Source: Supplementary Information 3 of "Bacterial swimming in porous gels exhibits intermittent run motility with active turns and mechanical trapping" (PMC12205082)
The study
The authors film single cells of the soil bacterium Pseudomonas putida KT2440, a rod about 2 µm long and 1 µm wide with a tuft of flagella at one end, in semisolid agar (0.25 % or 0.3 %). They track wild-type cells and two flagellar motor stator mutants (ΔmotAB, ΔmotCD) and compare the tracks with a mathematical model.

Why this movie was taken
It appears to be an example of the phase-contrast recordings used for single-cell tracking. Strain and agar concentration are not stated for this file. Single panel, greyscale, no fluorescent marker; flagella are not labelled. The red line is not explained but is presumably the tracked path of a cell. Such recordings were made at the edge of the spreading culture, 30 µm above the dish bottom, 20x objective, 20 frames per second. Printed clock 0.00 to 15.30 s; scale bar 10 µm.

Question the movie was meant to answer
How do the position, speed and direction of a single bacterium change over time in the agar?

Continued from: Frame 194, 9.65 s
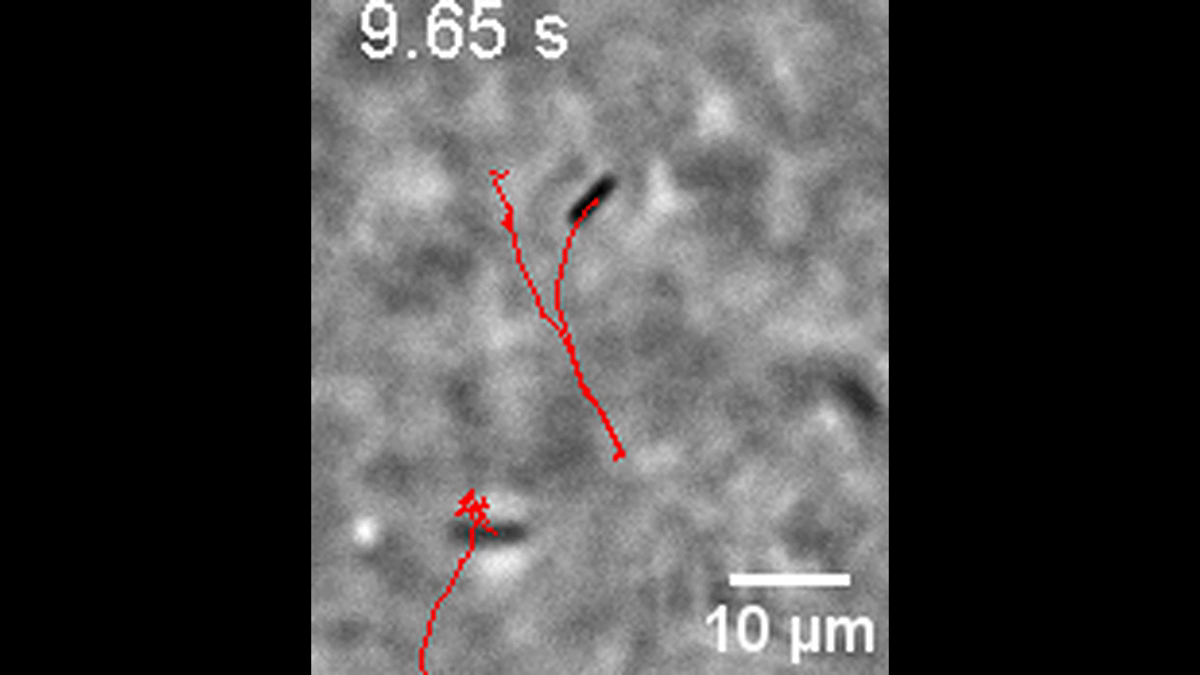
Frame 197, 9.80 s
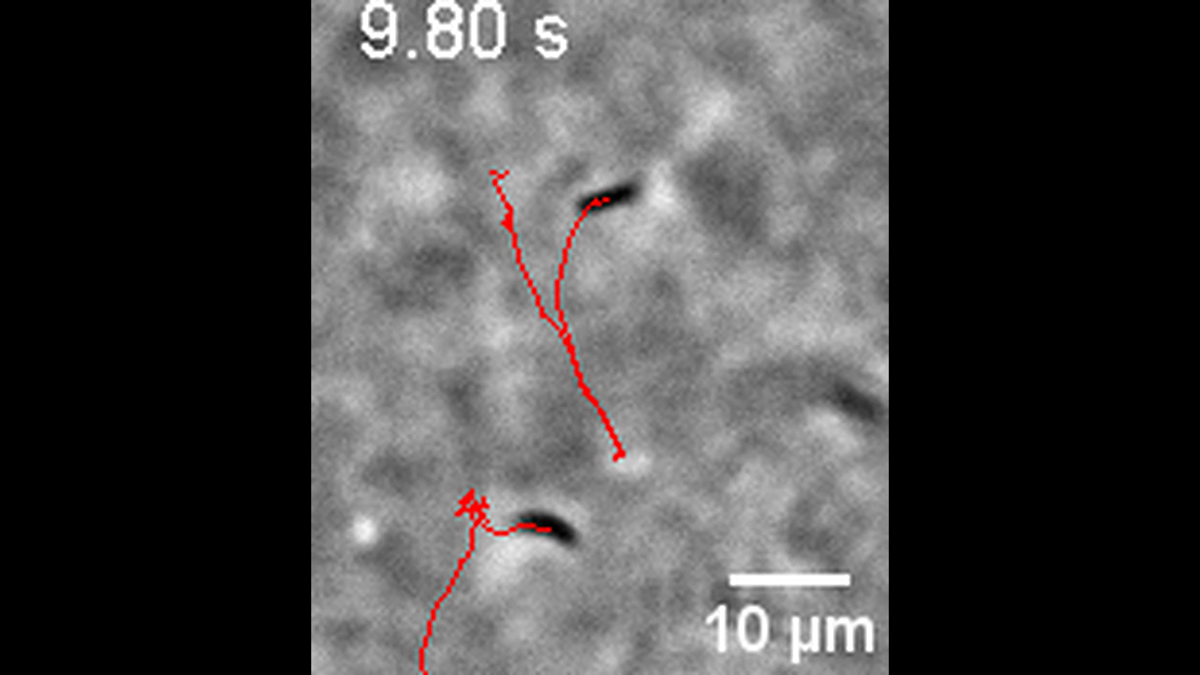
The second cell leaves its trap along a new route, and its acceleration suggests that its motors were already delivering thrust when the gel let go. It advances about 1 µm by 9.70 s, then nearly 2 µm in each of the next two 0.05 s steps, rising from roughly 20 to 35 µm/s. That exceeds its entry speed of about 20 µm/s, so looser pores or a change of swimming mode are both possible. It leaves at least 65° from its entry heading, so the earlier swinging probably brought it to another opening. Followed through that swing, its original front appears to lead still, which would need no lasting reversal.

The body sharpens as it returns toward the focal plane and arcs along its path. A curved pore could guide it, but rolling of an already curved cell could also expose the bend.

The first cell remains trapped while its front swings about 25°, mostly by 9.75 s, and its centre shifts about 1 µm. Free Brownian rotation would give only about 5° in 0.1 s, so flagellar torque or gel recoil is likelier. A blurred bright patch appears at that cell's former dead end from 9.75 s, perhaps another cell above or below the focal plane.

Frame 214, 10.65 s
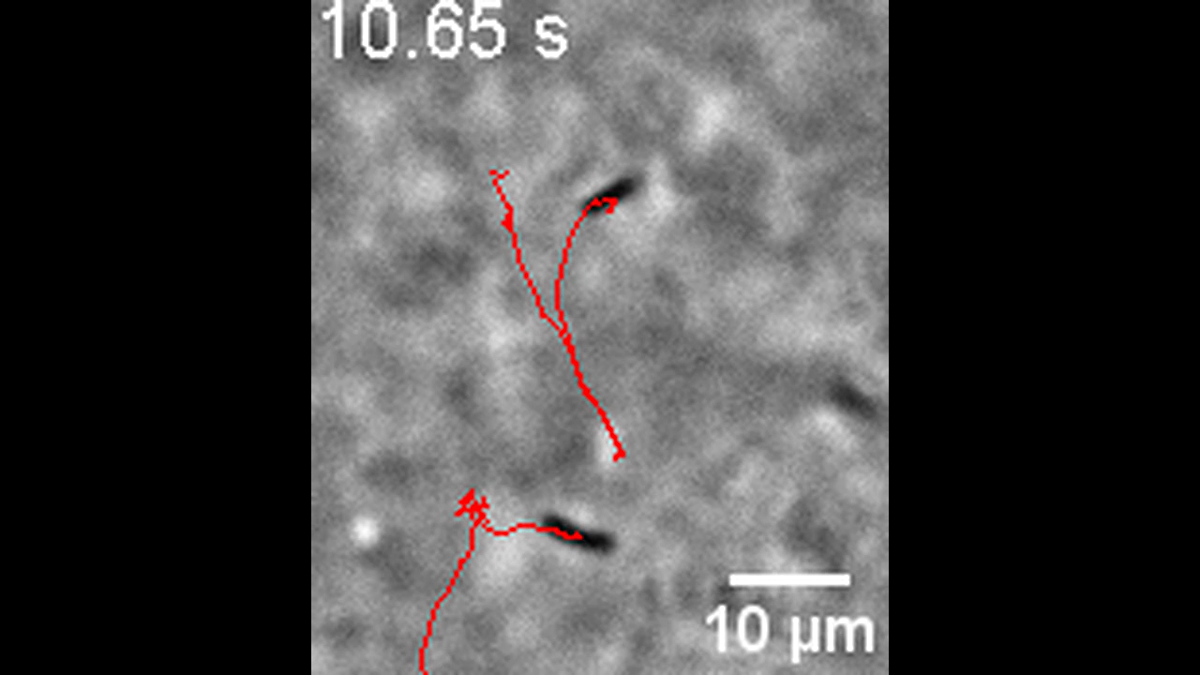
The second cell is caught again almost at once. It gains another 1.2 µm by 9.85 s, then holds nearly still for over half a second, slips about 1 µm forward between 10.40 and 10.50 s with the same end in front, and stops again, so it has probably pushed into another narrow passage. Its arched body straightens by 10.20 s, arches again at 10.50 s, then bends slightly the opposite way. A curved cell rolling against its turning flagella would look like this, but gel could also bend it, perhaps at a division site.

The first cell stays trapped and swings. Its rear pole sweeps until the body has turned about 30-35° by 10.35 s, while the front stays nearly fixed; the body then swings back some 25° within 0.1 s. The front is probably held, and this quick return favours flagellar torque or gel recoil over Brownian turning.

The bright patch persists at the first cell's former dead end. It arrived well after that cell had gone, so it is a separate body and not something the cell left behind.

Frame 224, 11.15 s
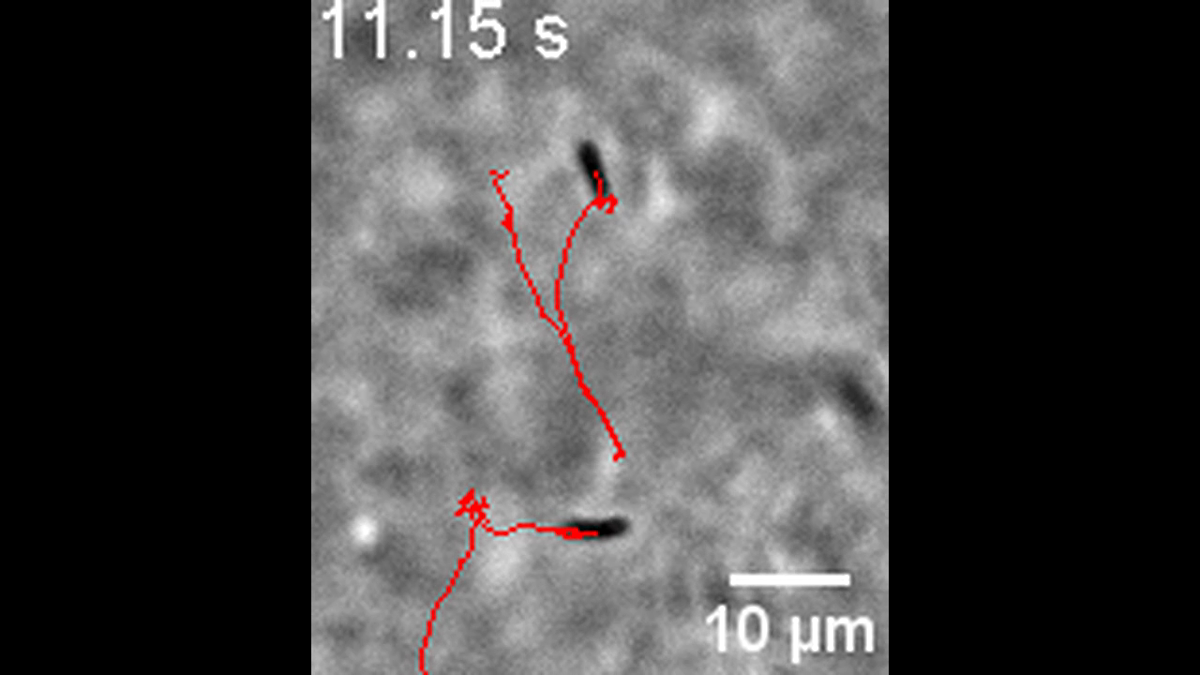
The first cell breaks its hold by tipping through depth, then leaves on a new heading. It barely changes until 11.00 s, looks strongly foreshortened at 11.05 s, then stretches out again some 85° from its earlier axis and moves about 3 µm by 11.15 s, roughly 30 µm/s. So large a turn in 0.15 s is far beyond Brownian rotation, so flagellar torque, perhaps helped by gel recoil, probably swung it toward an opening outside the imaged plane. Which pole leads cannot be followed through the tilt, so a motor reversal is possible but not shown.

The second cell slides back about 2 µm by 10.80 s, pauses, then moves forward some 3 µm after 11.00 s at about 20 µm/s, without turning end for end. Two motor reversals would explain this; elastic recoil after pushing is less likely over such a distance, though not excluded. Its curvature flips between 10.90 and 11.05 s, supporting a bent cell that rolls. Its heading shifts by about 25°, so the renewed push may reach a different gap.

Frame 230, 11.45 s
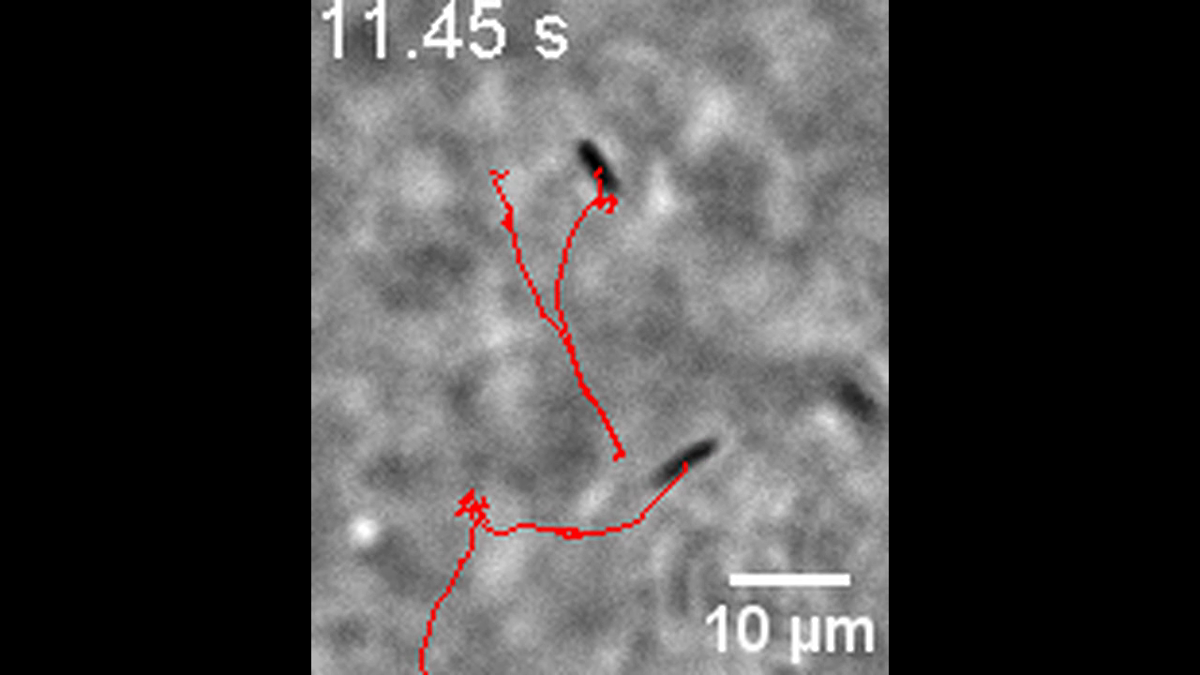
The second cell breaks out of its narrow passage: its renewed push reaches an open route, carrying it about 9.5 µm with the same end leading. Flagellar thrust drives it at 30-40 µm/s while path and body curve together by roughly 45°, until 11.30 s. It then surges about 3 µm in 0.05 s, near 60 µm/s, and brakes to about 15 µm/s by 11.45 s as its body turns back some 10-20° and slips sideways. A curved pore opening into a wider space and ending against mesh would explain this sequence. Its earlier back-and-forth movement may have helped it find this gap, whether through reversals or recoil.

The first cell's hop has already ended: it stays put and turns only about 10°, within Brownian range, so it is probably trapped again.

The bright patch at that cell's former dead end shifts about 2 µm and tilts, while the surrounding texture does not, so it is probably another bacterium out of focus.

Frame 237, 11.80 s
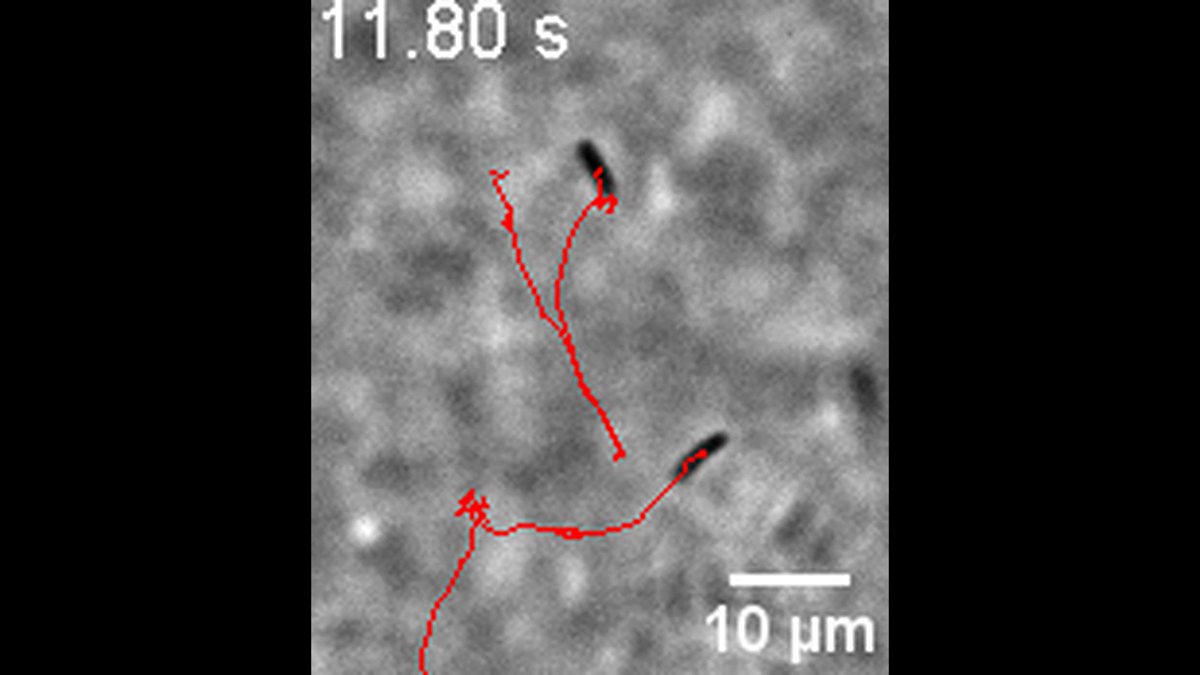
The second cell's run ends in a new trap. It lunges about 2 µm forward by 11.50 s, roughly 40 µm/s, so the slowdown at 11.45 s was only a brief check. It then makes no net progress, probably because the pore has narrowed around its leading end. The body still rocks by about 20° between successive 0.05 s frames and its bend changes shape, as a curved cell rolling against turning flagella might do. Free Brownian rotation would turn so long a rod only about 3° in that time, so the motors are probably still running, though elastic gel could throw the body back. The first cell stays trapped and barely changes.

The elongated neighbour turns gradually by about 25-30° while shifting only about 1 µm, so it too is probably partly held. The bright patch leaves the first cell's former dead end, apparently travelling about 7 µm, mostly after 11.60 s, which strengthens the case that it is a motile bacterium below or above focus. A banded body that appears beyond the second cell by 11.70 s and then fades is probably another cell changing depth.

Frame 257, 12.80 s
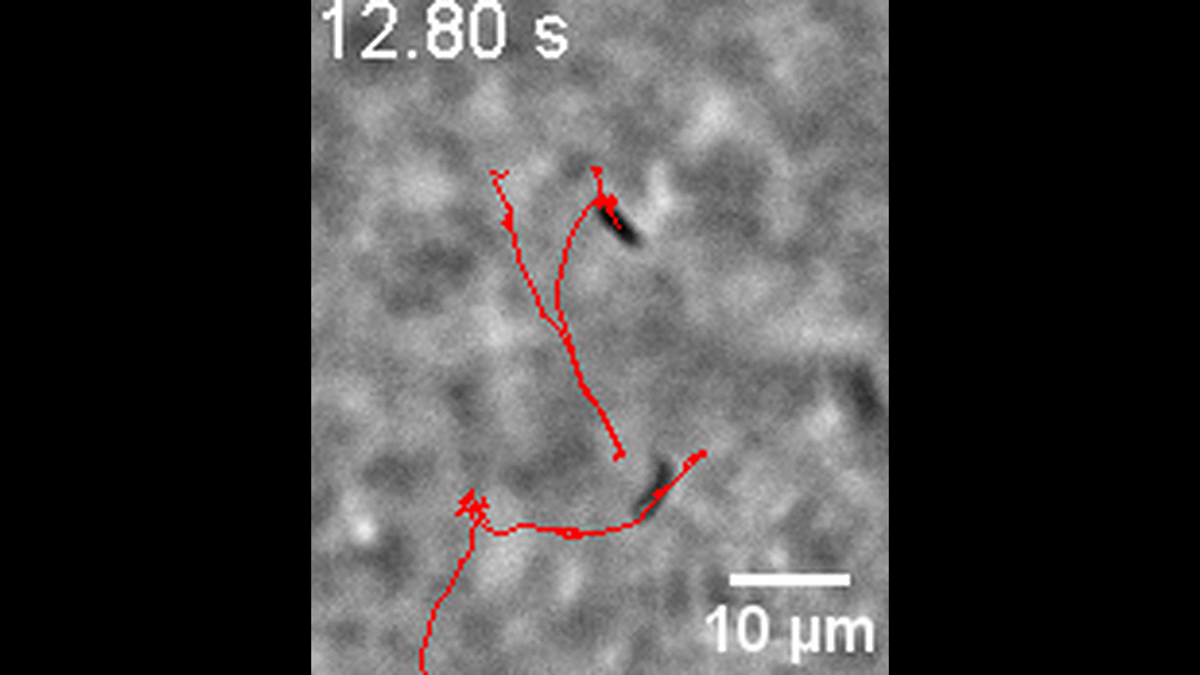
Both trapped cells now back out with the formerly rear pole in front, so motor reversal again looks like the likeliest way out of a dead end. The second cell first rocks by about 20° and arches, without advancing, until 12.35 s. It then turns slightly at 12.40 s and shoots back along its entry path, about 3 µm by 12.45 s and 4 µm by 12.60 s, with no end-for-end turn seen. The retreat starts near 50 µm/s, at least as fast as its outward run, and is over within 0.2 s. Gel that the cell had strained could add to such a jump, but recoil alone over 4 µm seems unlikely. By 12.80 s the cell has turned some 20°, and its paler body suggests a tilt or depth change as it is caught again.

The first cell holds until 12.70 s, then covers about 5.5 µm by 12.80 s, near 55 µm/s. It passes back through its earlier trap and out the other side, away from its entry path, so reversal probably opened a third route there.

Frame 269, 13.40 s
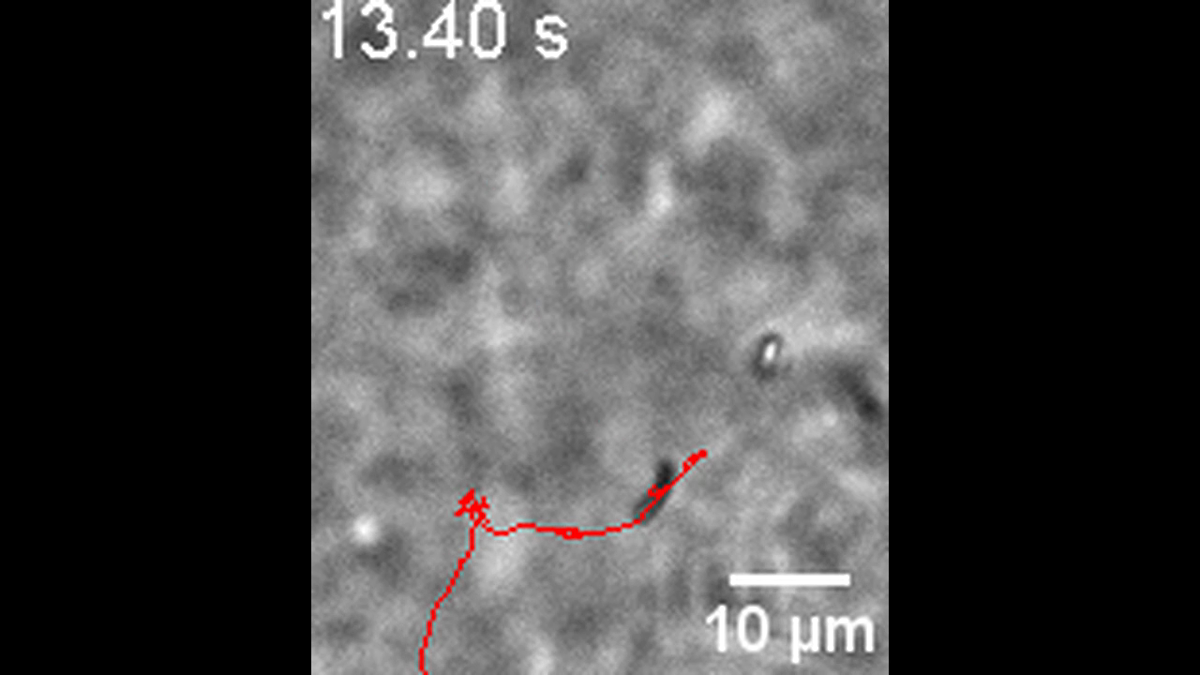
The first cell's reversal pays off: the third route carries it about 15 µm further by 13.20 s, at roughly 50 µm/s at first and then 30-35 µm/s, with the same end leading. Its body follows two gentle bends without a stall, so this chain of pores is probably wide and well connected.

The cell then turns by about 30°, slows to some 20 µm/s and nearly stops laterally by 13.40 s. Its dark rod becomes a short bright core with a dark rim, so it is probably tipping toward end-on and changing depth. It may be swimming up or down through the gel or caught while tilted. The loss of its track therefore need not mark the end of its run.

The second cell remains trapped but rocks by about 20° within 0.1 s, without net progress. Free Brownian rotation would usually be smaller for so long a rod, so its motors probably still turn. The elongated neighbour turns about 20° in place, as before.

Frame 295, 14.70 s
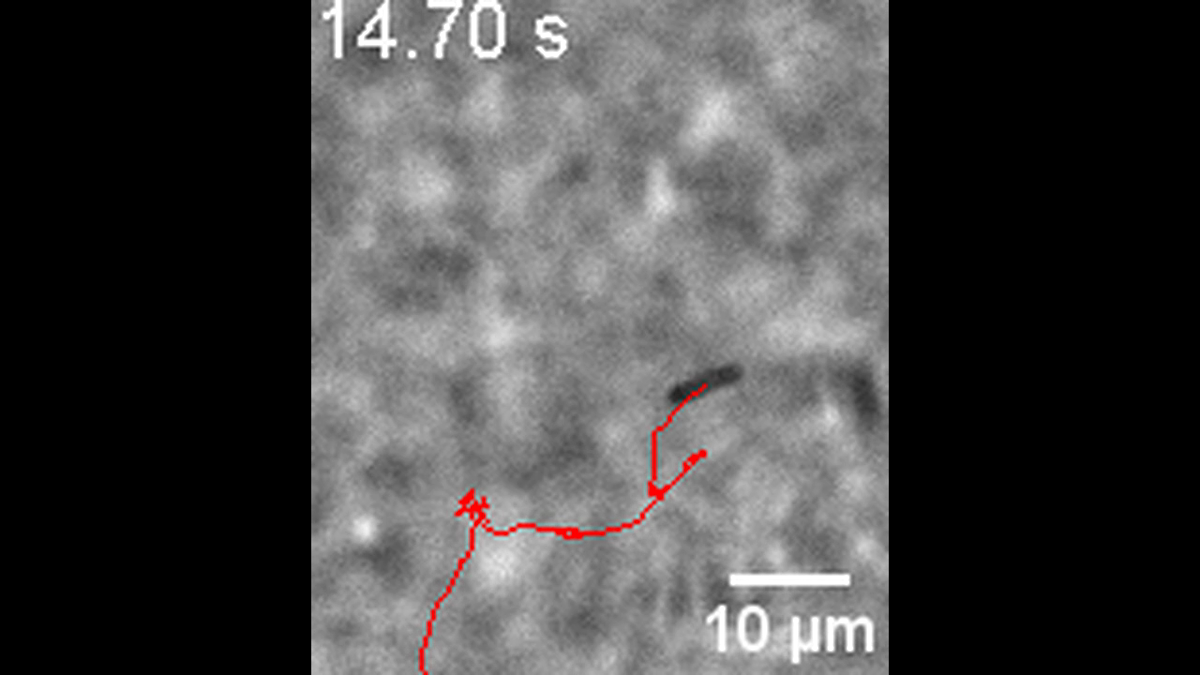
The second cell gets past its dead end by backing up, reorienting and swimming forward again, which implies two motor reversals if flagella also drove the retreat. While held from 13.40 to 14.35 s, its front half swings toward a new heading as its rear stays on the old path. The body therefore bows, as if the rear were still gripped while thrust or gel contact steered the front into another opening.

The cell then runs about 4 µm by 14.50 s and nearly 6 µm more by 14.70 s, at about 30 µm/s, with its original front leading. Its arched body follows a curving route alongside the former dead end, so a retreat of under 5 µm sufficed to reach a different pore.

The first cell swims on out of focus rather than being caught while tilted: its image breaks into fringes that move about 7 µm between 13.45 and 13.70 s, roughly 30 µm/s, along a new lateral heading. They then open into wider rings that are lost by about 14.1 s, so it is probably still changing depth. The elongated neighbour still turns in place.

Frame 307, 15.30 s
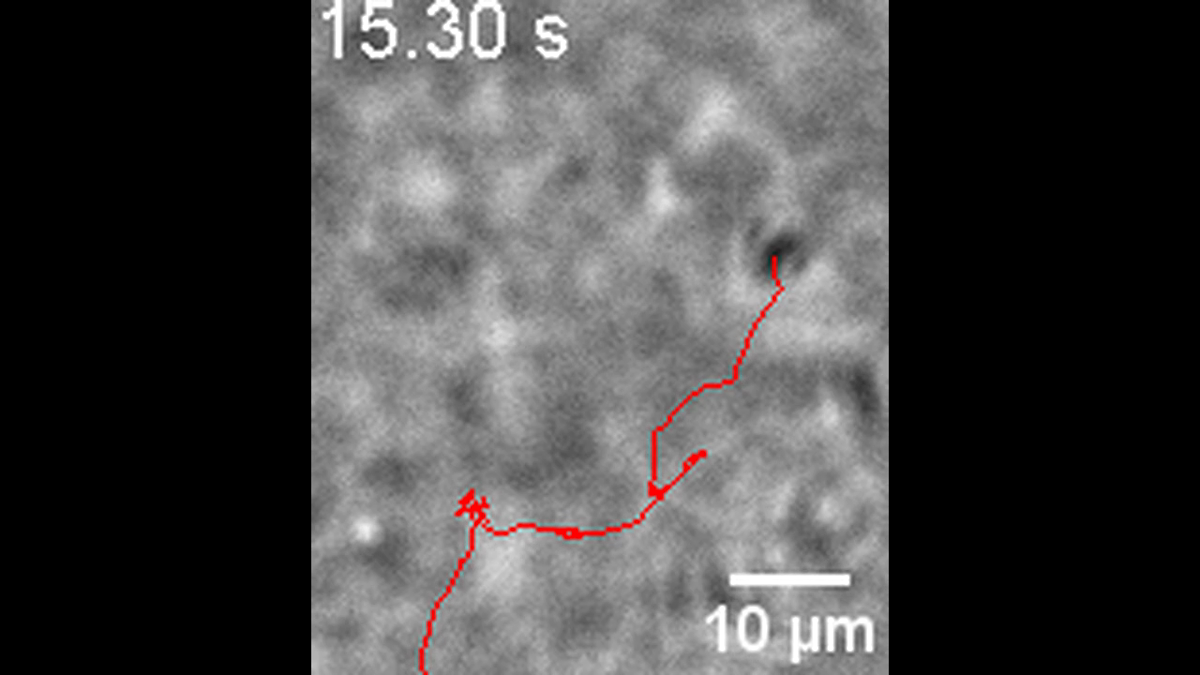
The second cell keeps running forward but is first checked and deflected, probably by the gel mesh. It advances only about 0.5 µm by 14.80 s, then regains roughly 20 µm/s by 14.90 s and 40 µm/s by 15.10 s. As it accelerates, its body turns about 35° and slips partly sideways through a kink in the track. Its original front still leads, so this reorientation needs no motor reversal, unlike its previous escape.

Near 15.20 s the cell turns again by some 40°, shortens from over 5 to about 3.5 µm and gains a strong halo, then blurs. It is probably tipping and swimming out of the focal plane, so the slowdown to about 15 µm/s may be partly foreshortened motion rather than a trap.

This single cell has thus changed direction both by backing out and by deflection during forward runs, suggesting that reversals and pore geometry together shape its path. The elongated neighbour holds its site, which again argues against flow.

